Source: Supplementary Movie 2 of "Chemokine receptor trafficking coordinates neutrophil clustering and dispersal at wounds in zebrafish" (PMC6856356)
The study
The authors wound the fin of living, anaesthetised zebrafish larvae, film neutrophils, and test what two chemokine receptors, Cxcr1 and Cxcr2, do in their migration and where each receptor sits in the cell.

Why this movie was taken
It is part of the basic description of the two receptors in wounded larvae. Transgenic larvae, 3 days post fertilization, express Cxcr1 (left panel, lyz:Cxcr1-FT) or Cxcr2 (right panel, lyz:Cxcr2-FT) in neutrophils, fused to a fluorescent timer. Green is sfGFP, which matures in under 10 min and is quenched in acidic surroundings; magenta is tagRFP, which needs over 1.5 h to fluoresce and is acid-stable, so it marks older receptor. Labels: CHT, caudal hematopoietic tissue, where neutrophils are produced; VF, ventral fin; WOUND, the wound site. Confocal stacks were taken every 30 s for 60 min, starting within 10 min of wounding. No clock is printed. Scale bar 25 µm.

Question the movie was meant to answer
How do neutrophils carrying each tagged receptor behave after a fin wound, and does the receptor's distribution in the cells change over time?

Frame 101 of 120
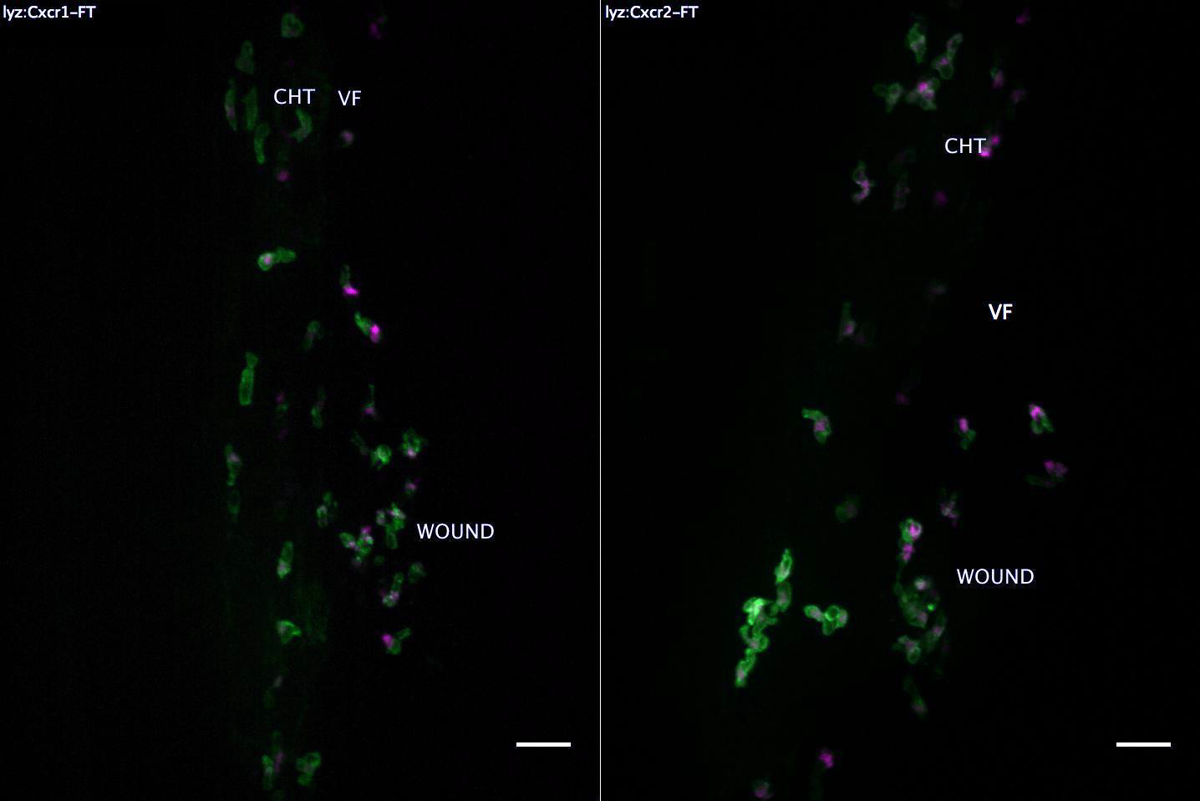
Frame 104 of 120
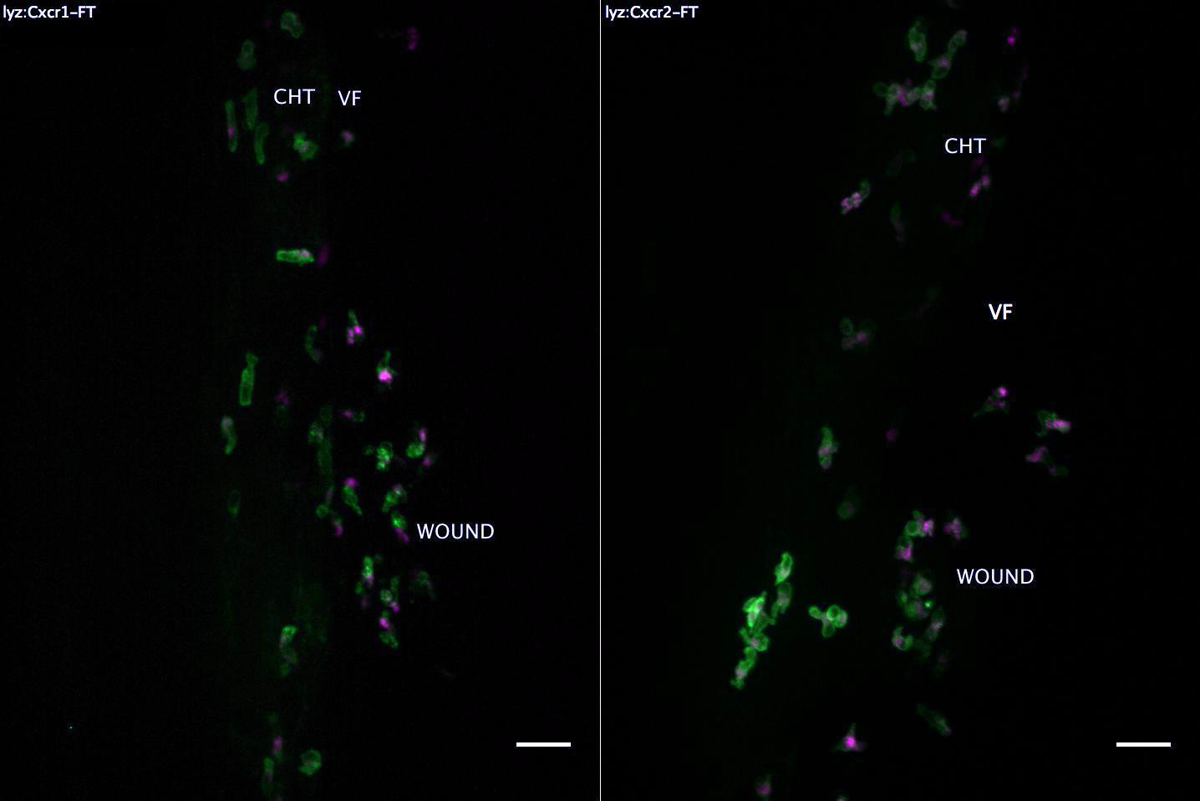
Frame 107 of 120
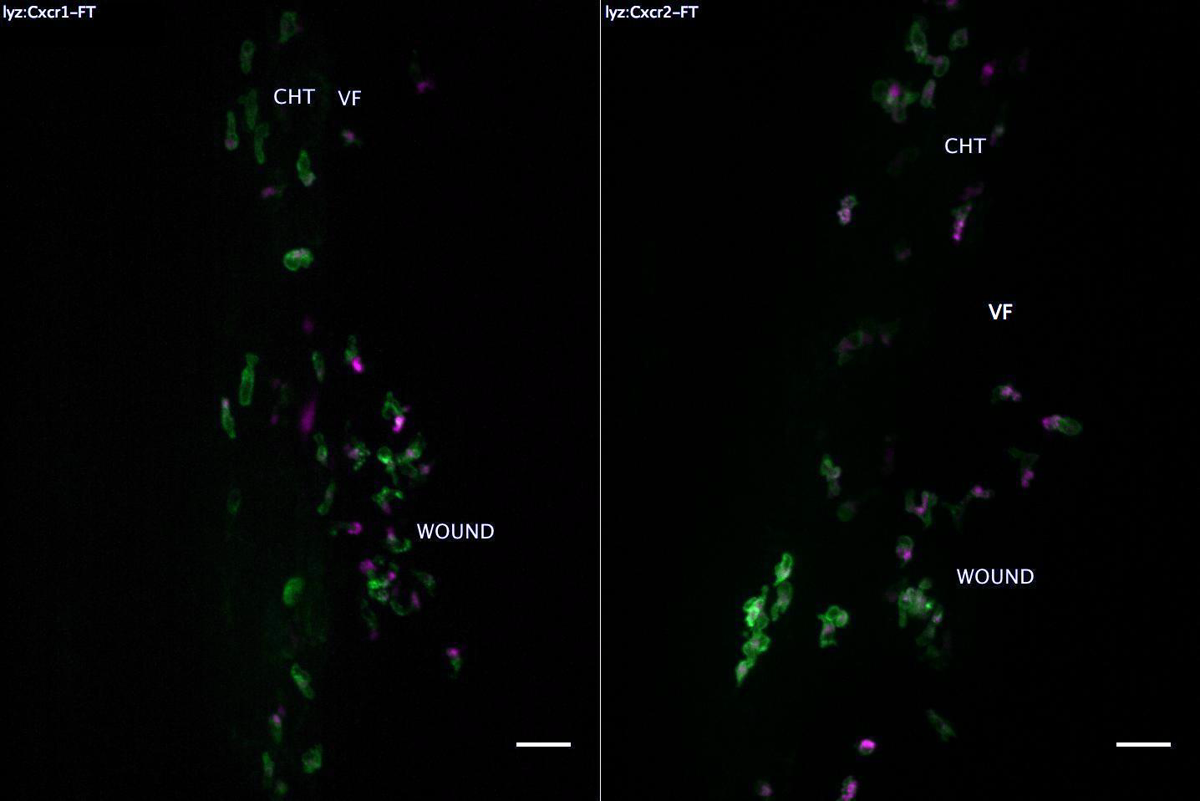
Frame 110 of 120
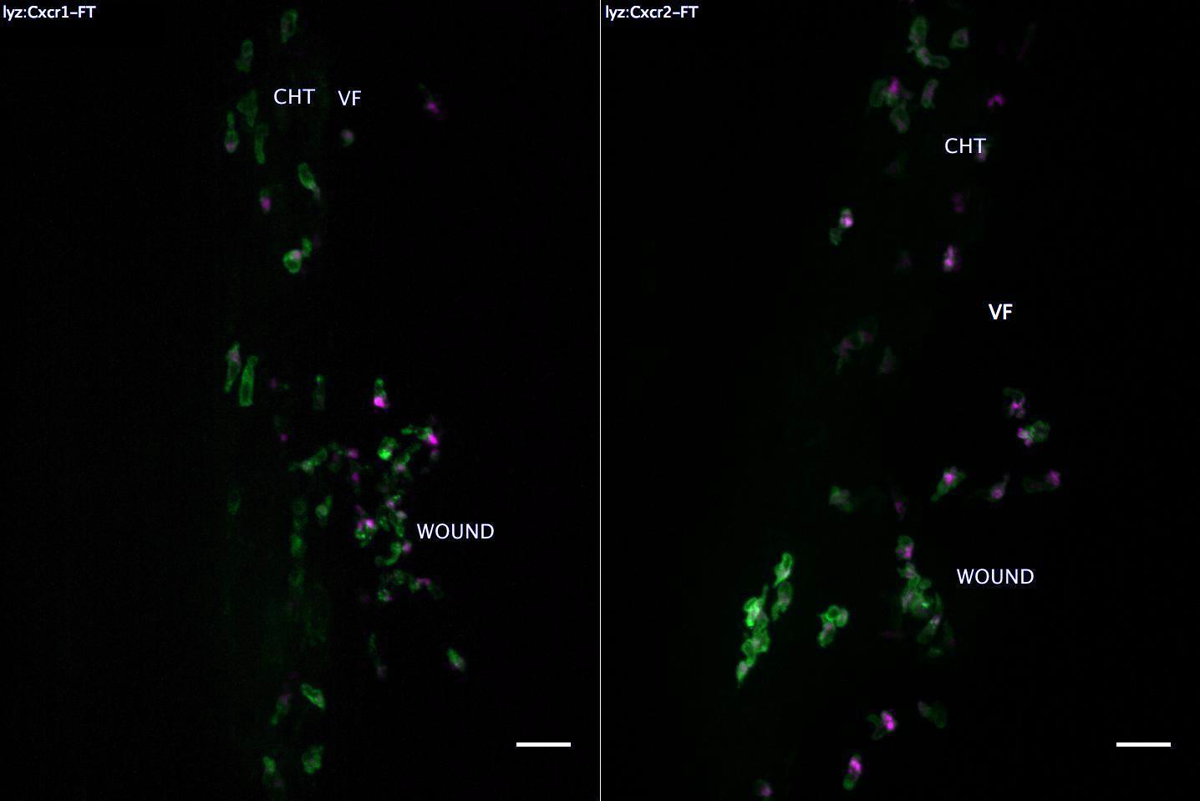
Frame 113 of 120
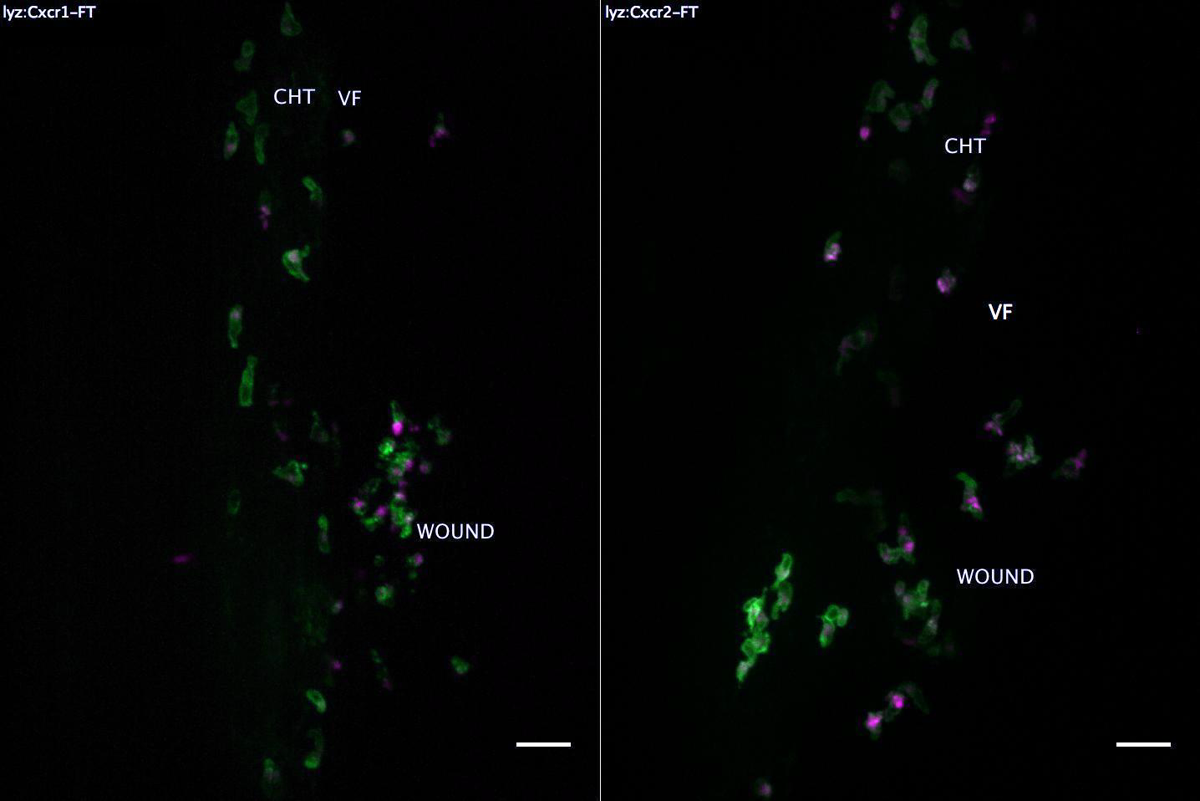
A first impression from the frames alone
A second bright, nearly stationary Cxcr1-FT body marks the upper gathering point, about 60-65 µm along the wound from the long-lived rounded cell. Frames: from about frame 99-101 a compact body with very bright sfGFP clumps recurs at almost the same spot. Neighbours gather around it in frames 109-118, and it shifts only slightly by frame 120. My notes described the upper group as fluctuating and gave a fixed focus only to the lower one. Established: in other zebrafish wounds a rounded, arrested pioneer neutrophil can seed a swarm (PMC8298094). Inference: several arrested cells may form along one wound and share the incoming neutrophils. Persistent damaged tissue could also hold cells at both sites, and identity through crowded frames is not certain.

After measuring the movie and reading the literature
A paused wound neutrophil, not a proven swarm seed
One bright immune cell rounds up and stays put for about ten minutes in a crowded stretch of a zebrafish fin wound, but cells had drawn together there even more tightly before it stopped, so this one case gives no good evidence that it attracts the others.

When a zebrafish larva's fin is cut, neutrophils crowd at the wound and often disperse. The first reader saw a second bright, nearly motionless Cxcr1-FT body late in the movie and proposed that several arrested cells might share incoming neutrophils.

The key limit first: whether neighbours turn inward after it stops is untested. An automatic velocity measure failed on a gathering visible by eye, so I discarded it. Everything here concerns one body in one larva.

The body is real. From frame 99 its bright peak stays within 1.7 µm rms, about 67 µm from the lower rounded cell. It appears to come from a motile cell at frames 95-98 and looks most like one rounded cell in frames 106-115; overlap, and a stretched profile at the end, leave identity unproven. This is a pause of about 8-10 minutes. Pauses are common in this fin: 18% of 136 overlapping tracker starts were as still, and 13 persistent spots, including both rounded cells, were found.

The proposed role is not supported. Cells drew together in the same area at frames 86-93 and then spread apart, with no rounded still body at the centre. Measured alike, their mean distance fell from 16.7 to 10.4 µm around that earlier centre; around the body it never fell below 15.3 µm in frames 99-120. There is evidence the other way: neighbour signal near the body rose about 39%, from frame 107 on, and cells briefly approach in frames 105-109. The middle of the wound filled as well, though the lower site did not until the end. Thus the site gathered more tightly without the body, but held more cells with it. That increase can be general recruitment; attraction cannot be told from it by amount alone.

In Movie 7, another larva of the same line, one rounded cell stayed still for about 42 minutes and no cluster formed around it, while one grew about 29 µm away. LTB4 pre-exposure limits the comparison, and another rounded cell sat beside that cluster.

The paper reports bright internalised Cxcr1, clustering and dispersal, but I found no account of this cell. Rounded pioneers and clusters that form and dissolve are known at zebrafish wounds (PMC8298094), as is abrupt slowing on contact with necrotic tissue or clustered cells (PMC7372224). My inference is an ordinary pause at an attractive part of the wound; its cause is unknown, and a swarm forming after the film ends is not excluded.

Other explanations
1. Arrested pioneer drawing in a second group (about 10%). For: rounded, still, and more neighbours from frame 107. Against: earlier gathering there without it was tighter; no contraction afterwards. Only about 10 min were filmed, whereas published initiation averages 36 min (PMC8298094), so a later swarm is not excluded.
2. Tissue damage holding cells at the site (compatible with the best explanation). For: occupancy shifting within the upper wound over frames 61-118. Against: nothing direct; no damage marker.
3. Different cells in turn, or overlap in projection (about 12% for frames 99-115; even odds for 116-120). For: crowding and shape changes. Against: continuous position and shape in 106-111 and 113-115.
4. Dying cell or debris (about 3%). For: round and bright. Against: apparent motile origin and stretched profile at 119-120; no death marker.

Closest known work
Nearest: PMC8298094 (opened). Zebrafish tail-fin wound; a pioneer stops, rounds up and becomes a swarm centre (initiation 36±7 min, aggregation 183±25 min); in 14% of larvae, transient clusters form and dissolve several times. Same: a rounded, still neutrophil; clusters forming and dissolving. Different: about 10 min here, no shown inward migration, earlier gathering.
PMC7372224 (opened): mechanical ventral-fin wounds give weaker, more variable clustering; neutrophils decelerate abruptly on touching necrotic tissue or other clustering cells. A ready account of a pause, not tested here.
PMC6856356 (source, opened): receptor trafficking, clustering and dispersal; no single-cell focus found.
Left as new: only this individual example in a Cxcr1-FT larva.

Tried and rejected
Inward step velocity (body +0.36±0.66 and -0.86±0.57 µm/min; frames 104-109 +1.16±0.93): rejected as uninformative because the positive control failed. First contraction comparison mixed core-included with core-excluded values; redone like for like, same direction but smaller difference. Measurements against my reading: neighbour signal near the body rose about 39% after the stop (peak 68.4 at frame 113; earlier maximum 58.6 at frame 64); a brief approach of neighbours is visible in frames 105-109; the lower site did not rise along with it in 108-115. So the reader's refutation condition (equal gathering without the body) is met for tightness, not for amount. Movie 7: one rounded cell within 1.2 µm rms over frames 50-135 (about 42 min), visited, its 6-20 µm ring 0.01-0.07 filled while a cluster about 29 µm away reached 0.15-0.24; but LTB4 pre-exposure makes it an imperfect control, and another rounded cell there sat next to where the cluster grew. Movie 3 shows bright clumps in moving cells, so brightness alone does not mean arrest.

